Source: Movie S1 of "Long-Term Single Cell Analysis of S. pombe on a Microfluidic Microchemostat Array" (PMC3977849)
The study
The authors built a microfluidic chip with 120 growth chambers and image-processing software to culture fission yeast (Schizosaccharomyces pombe) and measure single-cell length, division timing and elongation, including around a temperature shift.

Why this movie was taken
It shows cells in one chamber of the chip. Wild-type strain 972 h-, in YES medium (2% glucose); no fluorescent marker. Transmitted light, 40X objective; in the paper's imaging, slightly out of focus, cell outlines appear black and the septum appears as a bright white line. The chamber is divided into parallel lanes by structures called 'highways' (horizontal bars here). A pressed membrane is used to keep cells in a monolayer. One side has sieve channels supplying medium, the other an outlet; the frames do not label which is which. Supply channels are flushed every 20 min. Stated acquisition period 45 s, printed clock 0 to 18 h; many file frames are repeats. Temperature is not stated for this movie; no scale bar.

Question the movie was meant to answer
How do the cells behave in the chamber over many hours?

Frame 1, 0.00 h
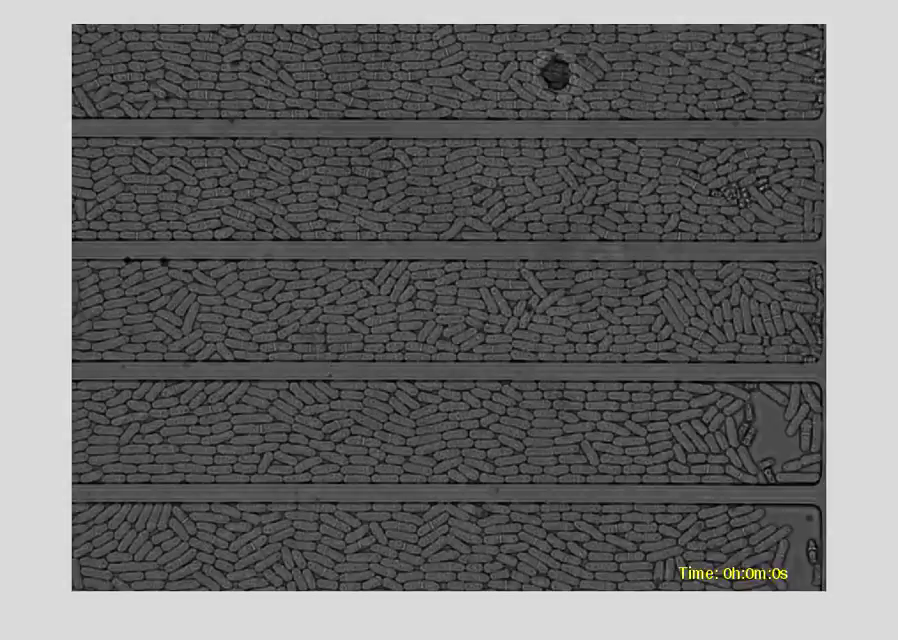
Fission yeast are rod-shaped cells that grow by adding wall at their tips, guided by microtubules and Cdc42-directed actin and secretion, while their width stays nearly fixed. From other work, a cell lengthens to roughly 14 µm, enters mitosis, then closes an actomyosin ring and builds a septum across its middle; digestion of that septum frees two daughters of about half the length. Division at a near-constant length keeps size steady across generations. Here wild-type cells in rich medium grow as a monolayer under a pressed membrane, so every lengthening cell must push its neighbours along the lane. The experiment asks whether growth and division can continue for many hours when nutrients are renewed and surplus cells can leave.

The population is already dense and appears to be proliferating: long and short rods lie together, and bright septa cross the middle of scattered cells, so the cells are at different stages of the cycle. One frame cannot show whether divisions are spread evenly or come in partial waves. Many rods lie parallel to the highways, probably aligned by the walls and growth pressure, with some tilted or crosswise patches. Two lanes still have cell-free space at their visible ends, into which the colony could expand. A few small, dark, shrunken-looking cells near these ends may be dead or damaged, though the frame alone cannot establish viability.

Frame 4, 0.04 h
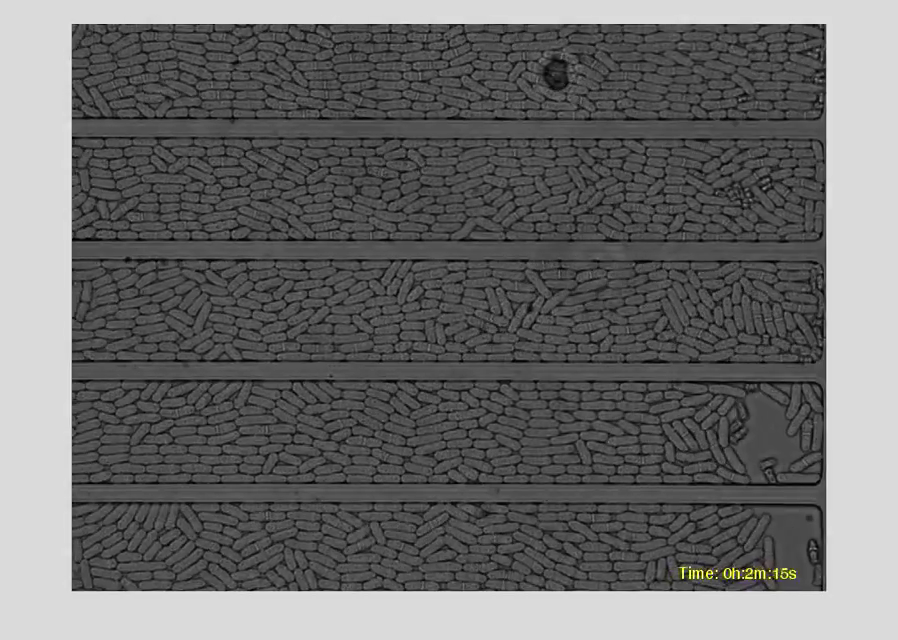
The cells have probably not retreated; this frame seems to show an earlier state than the opening one. Pairs of daughters that lie apart in the opening frame appear here as single rods: one beside the fourth lane's end wall still carries a bright septum, another near the colony's front shows only a fine line or none across its middle, and a third-lane rod has a sharp septum where the opening frame has two cells. Daughters cannot fuse back, so the opening frame was probably recorded some minutes later than its clock says.

The movement fits. Every lane looks about 2.8% shorter along its length: in the filled lanes cells lie nearer the end wall, by up to most of a cell length at the far side, and in the two lower lanes both ends lie nearer the middle. A bulk flow would shift a lane one way. Tip growth run backward by about five minutes, for a mass doubling of about two hours, would draw each lane in by this amount. The small dark cells at the fourth lane's front and the tilted leading rods of the lowest lane fit the same reading.

Septa mark a minority of cells across all lanes, so some cells are dividing while most elongate.

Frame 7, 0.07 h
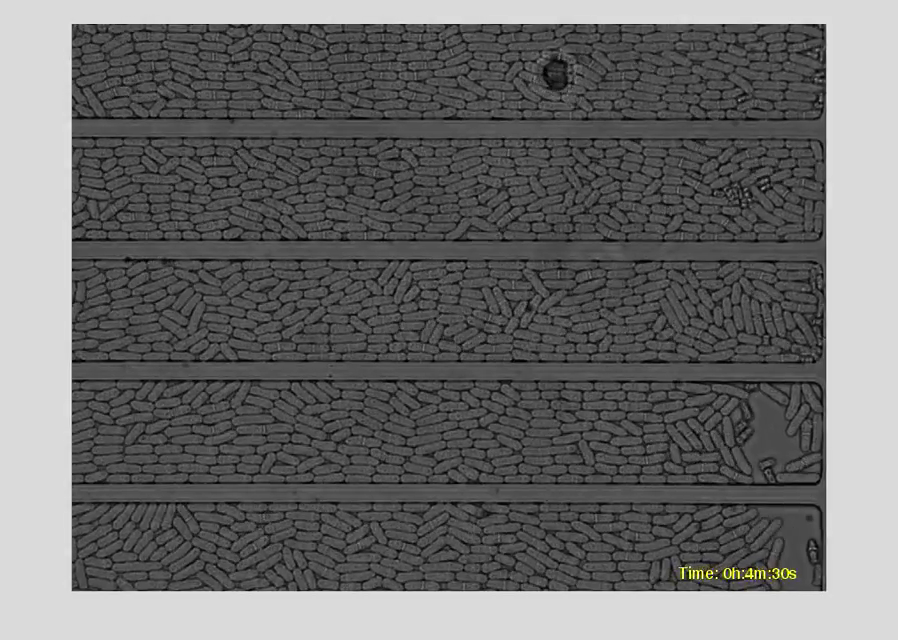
Tip growth now shows as collective movement in every lane. In the second lane, packed to its end wall, rods slide outward by an amount that rises steadily with distance from the wall, reaching about 0.4 of a cell length at the far side. The first and third lanes move the same way by less. In the two lower lanes the rods move apart from a nearly still middle: the far part slides outward while the front advances about a fifth of a cell length toward the end wall. Marks on the highways stay put. Medium flow would carry a lane in one direction, so this spreading in both directions points to elongation of the cells. It amounts to about 1.4% in just over two minutes, as expected for a doubling of roughly two hours.

The gap in the fourth lane narrows accordingly as the crowd grows into it, and the tilted leading rods of the lowest lane swing toward the wall as neighbours push from behind.

Division also advances. A long rod near the fourth lane's front has developed a waist, and the third lane's sharp septum has faded, probably as its middle layer is digested, though neither pair is clearly apart yet.

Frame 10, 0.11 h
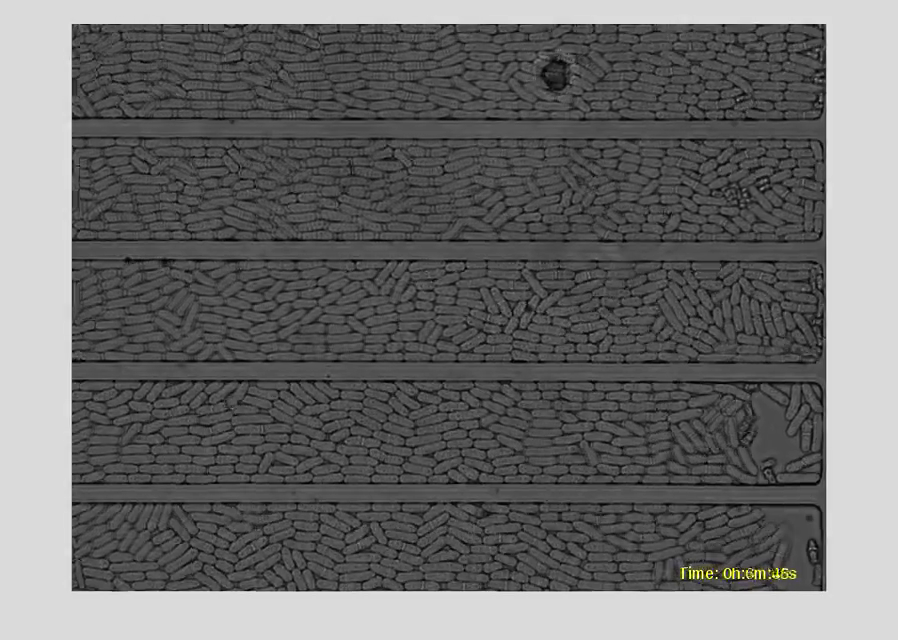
The packed lanes are still creeping away from their closed ends, as expected if growth drives the flow. In the second lane, tilted cells far from the end wall slid outward by up to almost half a cell length, while the dark cluster near the wall hardly moved. The third lane's crosswise patch moved less, and its rods kept their arrangement. Displacement that builds up with distance from a closed end fits many small tip extensions adding together; a uniform push by medium would not by itself produce that gradient, though uneven flow under the membrane still could.

In the fourth lane, the crowd is slowly filling the cell-free pocket: its front, with the dark cells at its edge, advanced by roughly another fifth of a cell length while the far part of the lane moved the other way. The lowest lane spreads likewise, though its tilted edge cells cannot be followed singly. This frame seems to mix successive exposures, so the many new stripes across cells cannot be counted as septa, and I cannot score any division.

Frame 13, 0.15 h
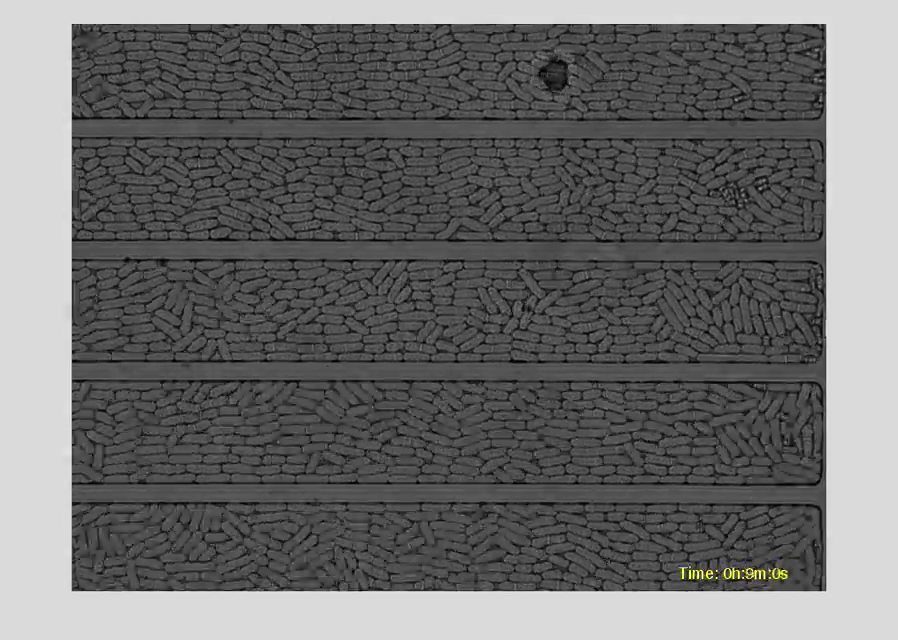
The crowds in the two lower lanes slid bodily toward the end wall, closing most of the free space that growth was filling only slowly. Crosswise rods deep in both lanes moved about two cell lengths, nearly as far as those at the leading edge, and largely kept their neighbours. In the fourth lane, the dark cells at the front are now squeezed between the crowd and the wall-side rods. Meanwhile the three filled lanes went on drifting the other way, a little, as before.

At the usual growth rate, the visible length of lane would add only a fraction of one cell length in these two minutes. A nearly uniform slide confined to the two lanes with free space therefore points to medium flow, a pressure change or release of stored crowding pressure. The third lane, already filled, hardly moved, so its packing probably resists such a push.

With the gaps largely closed, further tip growth should drive these lanes away from the wall. In the third lane, one rod that carried a sharp septum at 0.04 h now lies as two daughters, while another septated rod remains unseparated.

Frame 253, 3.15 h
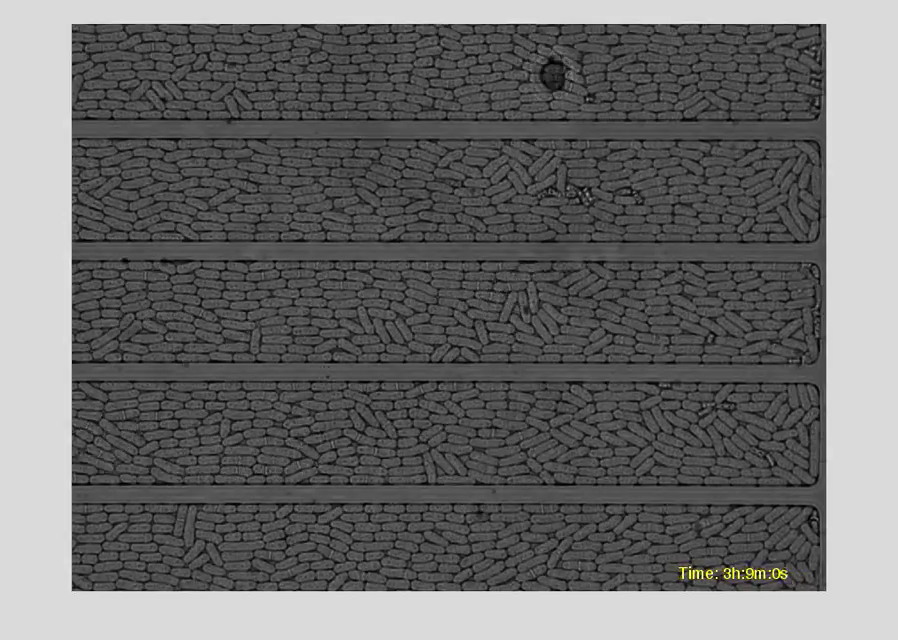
Growth and division have turned each packed lane into a slow conveyor that carries surplus cells away from its closed end. The second lane's small, dark, probably dead cells look like a built-in tracer. Their cluster lay two to three cell lengths from the end wall and is now about three times as far away, strung out along the lane with healthy rods between its pieces. That stretch implies cell mass doubling about every two hours, so more than half the cells seen earlier should have left the view. The drift remains steady and outward, and rises in proportion to distance from the wall: a crosswise cell far down the third lane moved about one cell length in the last nine minutes, while cells near the wall barely moved. That favours growth over flushing as the main driver.

Far from the walls, rods in the second and third lanes now lie more nearly parallel to the highways, probably turned by this stretching flow. Disorder persists near the wall and in small patches.

Division is partly synchronised. Typical rod length rose until about 1.4 h, fell by roughly a tenth as septa became more frequent between about 1.5 and 2.3 h, and has risen again. Septa are now sparse, so most cells are elongating between two weak waves.

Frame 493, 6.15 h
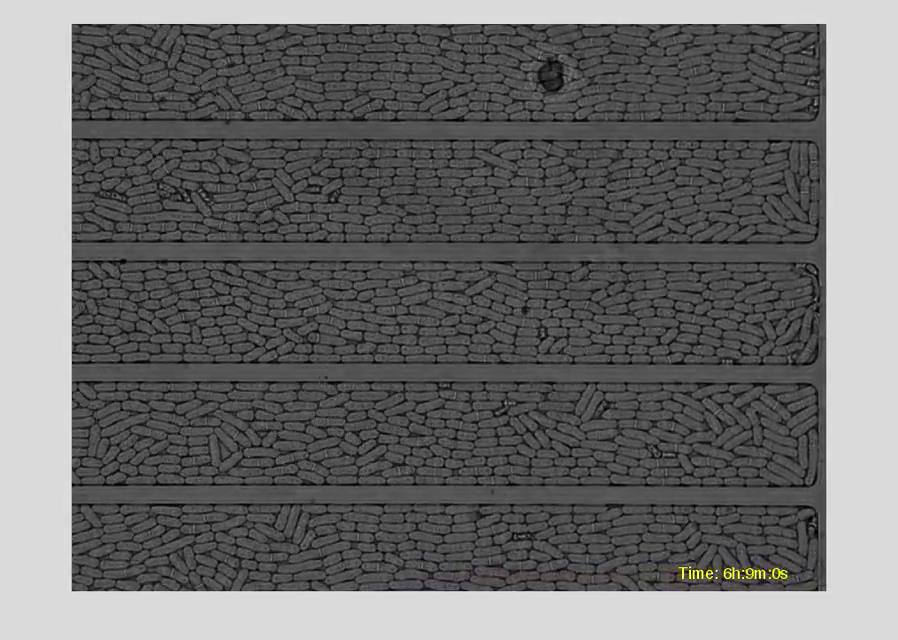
Growth has kept the lane conveyors running steadily for three more hours. The second lane's dark cluster has been carried from about a third of the way along the visible lane to near its far side, its three groups each ending up about 2.7 times farther from the end wall. A dark cell in the third lane moved by nearly the same factor, and two in the fourth by about threefold. Such proportional stretching is what uniform growth along the lane predicts. It gives a mass doubling about every two hours, with no sign of starvation in any stretch.

By this estimate, about 60% of the rods seen at 3.15 h have been pushed out of view, and those present descend mostly from cells nearer the wall. The dark cells show no clear multiplication, as expected if dead.

Division comes in partial waves. Typical rod length fell by about an eighth between 3.4 and 4.2 h as cell number rose, climbed again, and has just fallen by about a sixth since 5.4 h, with septa frequent now. The waves are about two hours apart, one generation, so many cells share a cycle phase while each still divides at its usual length.

Tilted rods far down the second lane, around the dark cells, weaken my earlier suggestion that order simply improves with distance.

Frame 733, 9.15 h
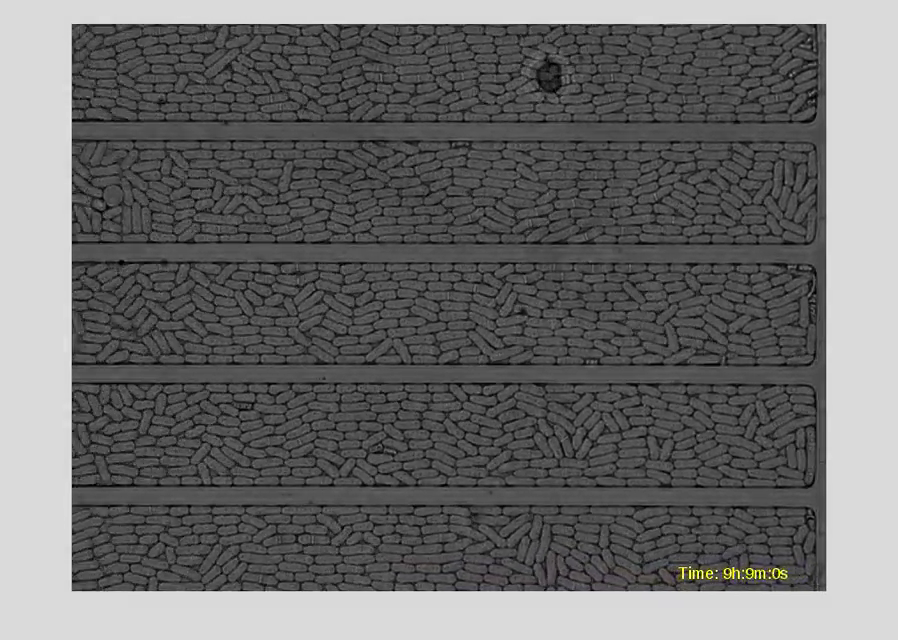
Growth in the lanes has kept the same pace through nine hours, which suggests medium still reaches every visible stretch. The second lane's old dark cluster has left the view. Two dark cells in the fourth lane and one along the third lane's highway now lie about 2.5 to 2.7 times farther from the end wall, if matched correctly. That gives a mass doubling of a little over two hours. Another partial wave of division passed at about 8 h: typical rod length fell by about a sixth and septa roughly tripled. Septa are now few again and the daughters are elongating.

The outflow was briefly reversed. Between about 8.4 and 8.8 h, cells in the far parts of several lanes were jolted toward the end wall by a fraction of a cell length, about eleven minutes apart, so an outside push, probably flow or pressure, acted against growth. A smooth round body entered the second lane from its open side at about 8.6 h and was pushed further in at about 8.8 h, joined by a smaller bright one. It is a rounded cell or debris from outside the view, and has since barely moved while rods turn crosswise around it.

Alignment has worsened in the third lane's far half, where neat rows have given way to chevrons and crosswise clumps, so stretching flow does not reliably impose order. The jolts, or rods buckling against resistance ahead, may be the cause.

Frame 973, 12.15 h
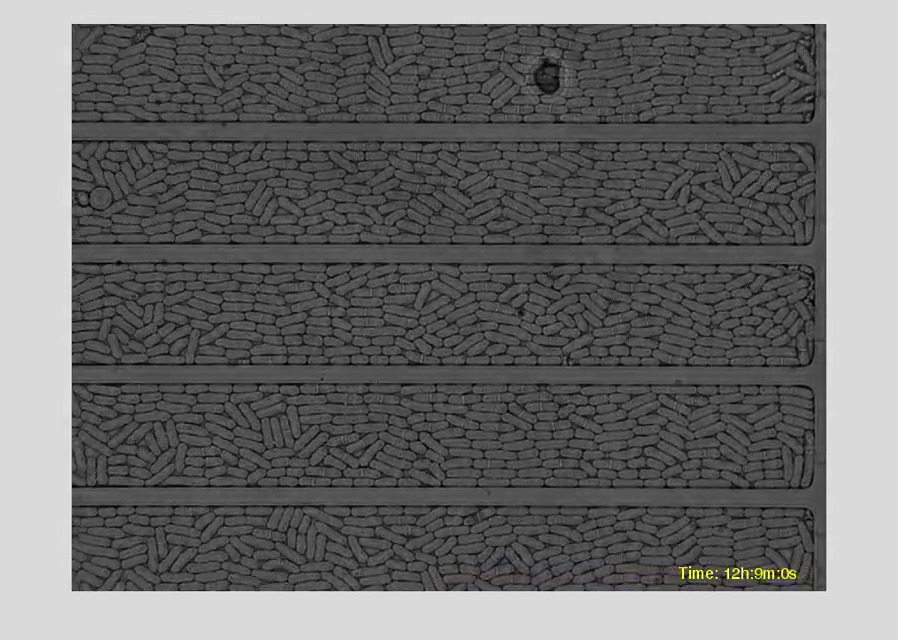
Growth continues at the same rate at twelve hours. Over the last nine minutes, tilted rods far along the second and third lanes slid outward by about one cell length, or roughly 5% of their distance from the end wall. That implies a mass doubling of a little over two hours, so growth has not slowed detectably. New rods keep replacing those lost from view, in waves: cell number rose and typical length fell at about 10 h, and another division wave is under way now, with septa common and long rods giving way to short ones. At about 10.0 h the far parts of several lanes jumped toward the end wall by up to half a cell length and rebounded within minutes, probably an outside push.

The third lane's far half has become more orderly, while crosswise clumps now dominate the fourth lane's. The fourth-lane patch lies about where the stretching conveyor should have carried the crosswise rods seen nearer the wall at 9.15 h. Disorder may therefore arise upstream and be carried outward, which weakens my idea of buckling at the far end.

The second lane's round body has crept only about a third of a cell length in three hours. It has not divided, but has widened by roughly 8%, so it may be a rounded, slowly swelling cell rather than inert debris. It is probably wedged under the membrane, and rods still tilt as growth pushes them past it.

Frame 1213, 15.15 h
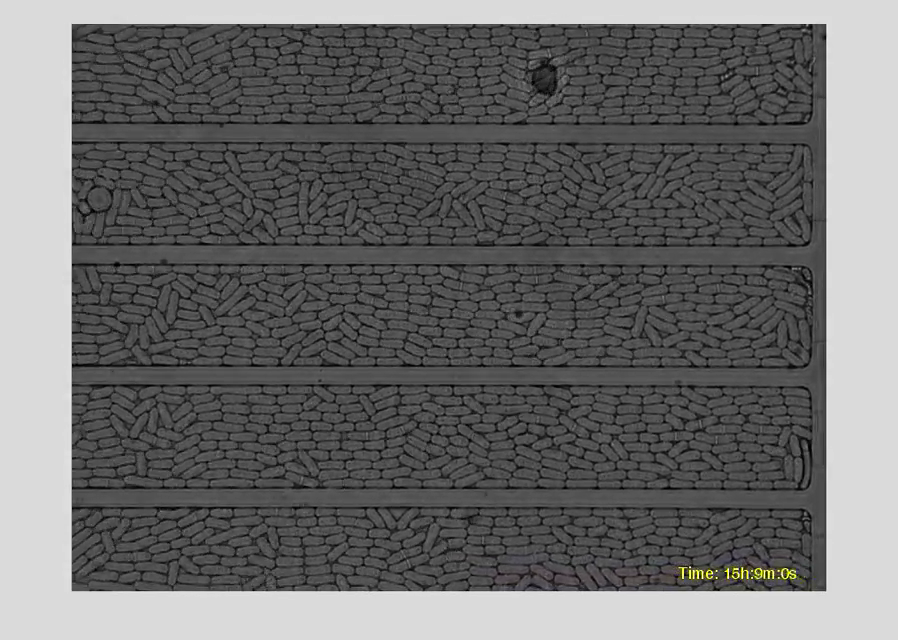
Fifteen hours in, growth still drives the lane conveyors. Over the last nine minutes, tilted rods far along the second and third lanes slid outward by about one cell length or a little more, 4 to 7% of their distance from the end wall. Over the last three hours the drift fits a mass doubling of about two hours.

Many rods look shorter and more brick-like than three hours ago because they are recently divided. Division waves passed at about 12.1 to 12.6 h and again at 14.1 to 14.7 h, and septa are now near their rarest. The longest rods have largely gone, so the upper tenth of lengths starts about 14% lower than at 12.15 h. This happens in all lanes, while cell width and growth rate are unchanged, so neither starvation nor division at a smaller size is needed to explain it.

The fourth lane's far half is now mostly orderly, as was the stretch of lane it came from, which supports disorder being carried outward. The third lane's far half has become tilted again although its source held fewer tilted rods, so disorder also arises along the way. The second lane's round body has stayed put, with crosswise rods stacked against its upstream side, as expected for a wedged obstacle.

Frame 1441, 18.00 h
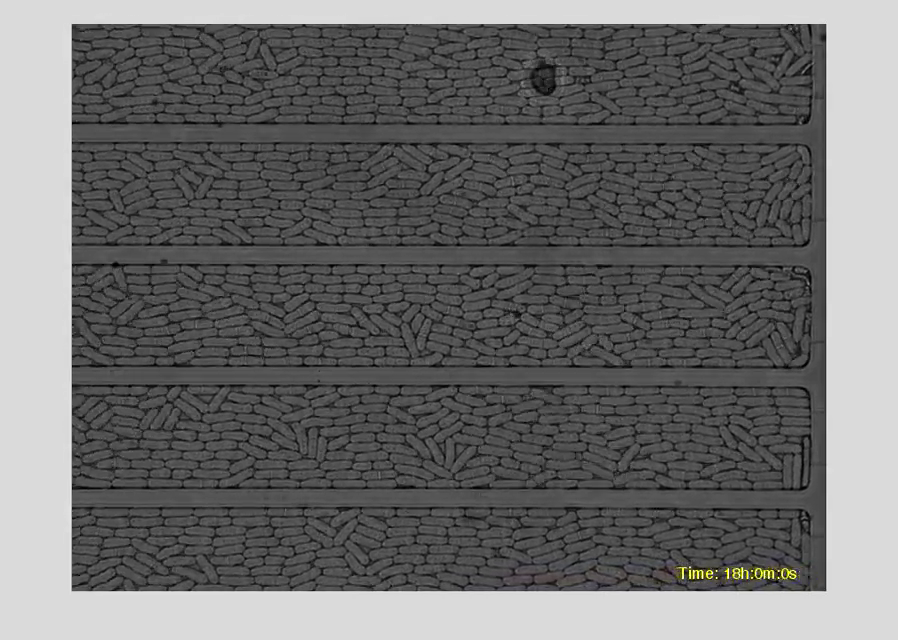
Eighteen hours in, the chamber is still a growing culture: growth pushes surplus rods outward and division replaces them. Over the last nine minutes, tilted rods in the second, third and fourth lanes slid outward by roughly 4 to 5% of their distance from the end wall, and over the whole interval the drift fits a mass doubling of about two hours, so growth shows no slowdown.

Many rods look longer and less brick-like than at 15.15 h because the cells have now grown toward their division length. A division wave passed at about 16.1 to 16.8 h, cell number fell as the daughters elongated and surplus rods left, and septa are beginning to increase again. One separation can be followed: a septated rod in the second lane kept its bright septum for about ten minutes and then parted into two daughters at about 17.9 h.

The second lane's round body was carried out of view at about 17.8 h with the rods around it, so it was only temporarily wedged; growth pressure or flushing probably freed it. Fewer crosswise rods remain there, fitting its role as an obstacle. The top lane's large dark body and the third lane's small spot have stayed put while rods passed, so they are probably stuck debris. Disorder still forms and dissolves, without visibly stopping outflow.

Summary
Wild-type fission yeast grow in packed monolayer lanes, each visibly closed at one end. Tip growth lengthens the rods, septation divides them, and the added length pushes neighbours away from the closed end. Two lanes first had free space there, which growth narrowed slowly until both crowds slid about two cell lengths toward the wall at about 0.15 h, too fast for growth and probably under flow or pressure. The image stamped 0.00 h appears to be out of sequence, from some minutes later, because daughters lie apart in it that are single rods in the next frames. From then on all lanes worked as outward conveyors. Drift rose in proportion to distance from the wall, and gives a mass doubling of 2.0 to 2.2 h in every three-hour block, without slowing, if the printed clock is right. Dark, probably dead cells served as tracers and agree. Division came in partial waves about 2.07 h apart, one generation: rods lengthened, septa became two to three times more frequent, and rod number rose by about a tenth. Around 8.4 to 8.8 h and at 10.0 h, brief outside pushes drove the far parts of several lanes inward. A round body entered the second lane from its open side at about 8.6 h and obstructed it until about 17.8 h.

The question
The cells keep growing and dividing as a crowded monolayer for 18 hours at a constant rate, while surplus cells move out of view. The movie answers this clearly for the population: drift, rod lengths and septa can be followed throughout. It answers only partly for single cells. Individual separations can be seen, such as a septated rod in the second lane that parted at about 17.9 h, but rods cannot be followed between frames hours apart and most leave the view. The lanes' exit lies outside the view, and flushing may add to the movement.

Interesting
Division is partly synchronised, and the waves roughly double in strength over 18 h while all five lanes stay nearly in phase. Cell width stays constant, so focus does not explain the changes in length. The waves are clear; their cause is not. The cells may have been loaded partly synchronised, with each lane then becoming kin of a few cells near the wall, or a shared change in medium or temperature may time division. Comparing chambers, changing the flush schedule and tracking septation in lineages would separate these.

Cells near the closed end probably become the ancestors of the whole visible lane. Tracers moved outward in proportion to distance, and the kymograph near the lowest lane's wall shows cell borders persisting for long stretches. I am fairly confident; mixing two fluorescently marked, equally fit strains would test it.

Tilted patches form and dissolve in full lanes (third lane disordered at 9.15 h, more orderly at 12.15 h; fourth lane the reverse). Some seem to be carried outward by the conveyor, others arise along the way. Growing rods in channels are known to lose order intermittently by buckling (PMC9653230), and inward pushes and obstacles may add to this here. The patches are clear, their cause uncertain. Tracking rod angles while varying lane width and flushing, or using rounder polarity mutants, could separate these.

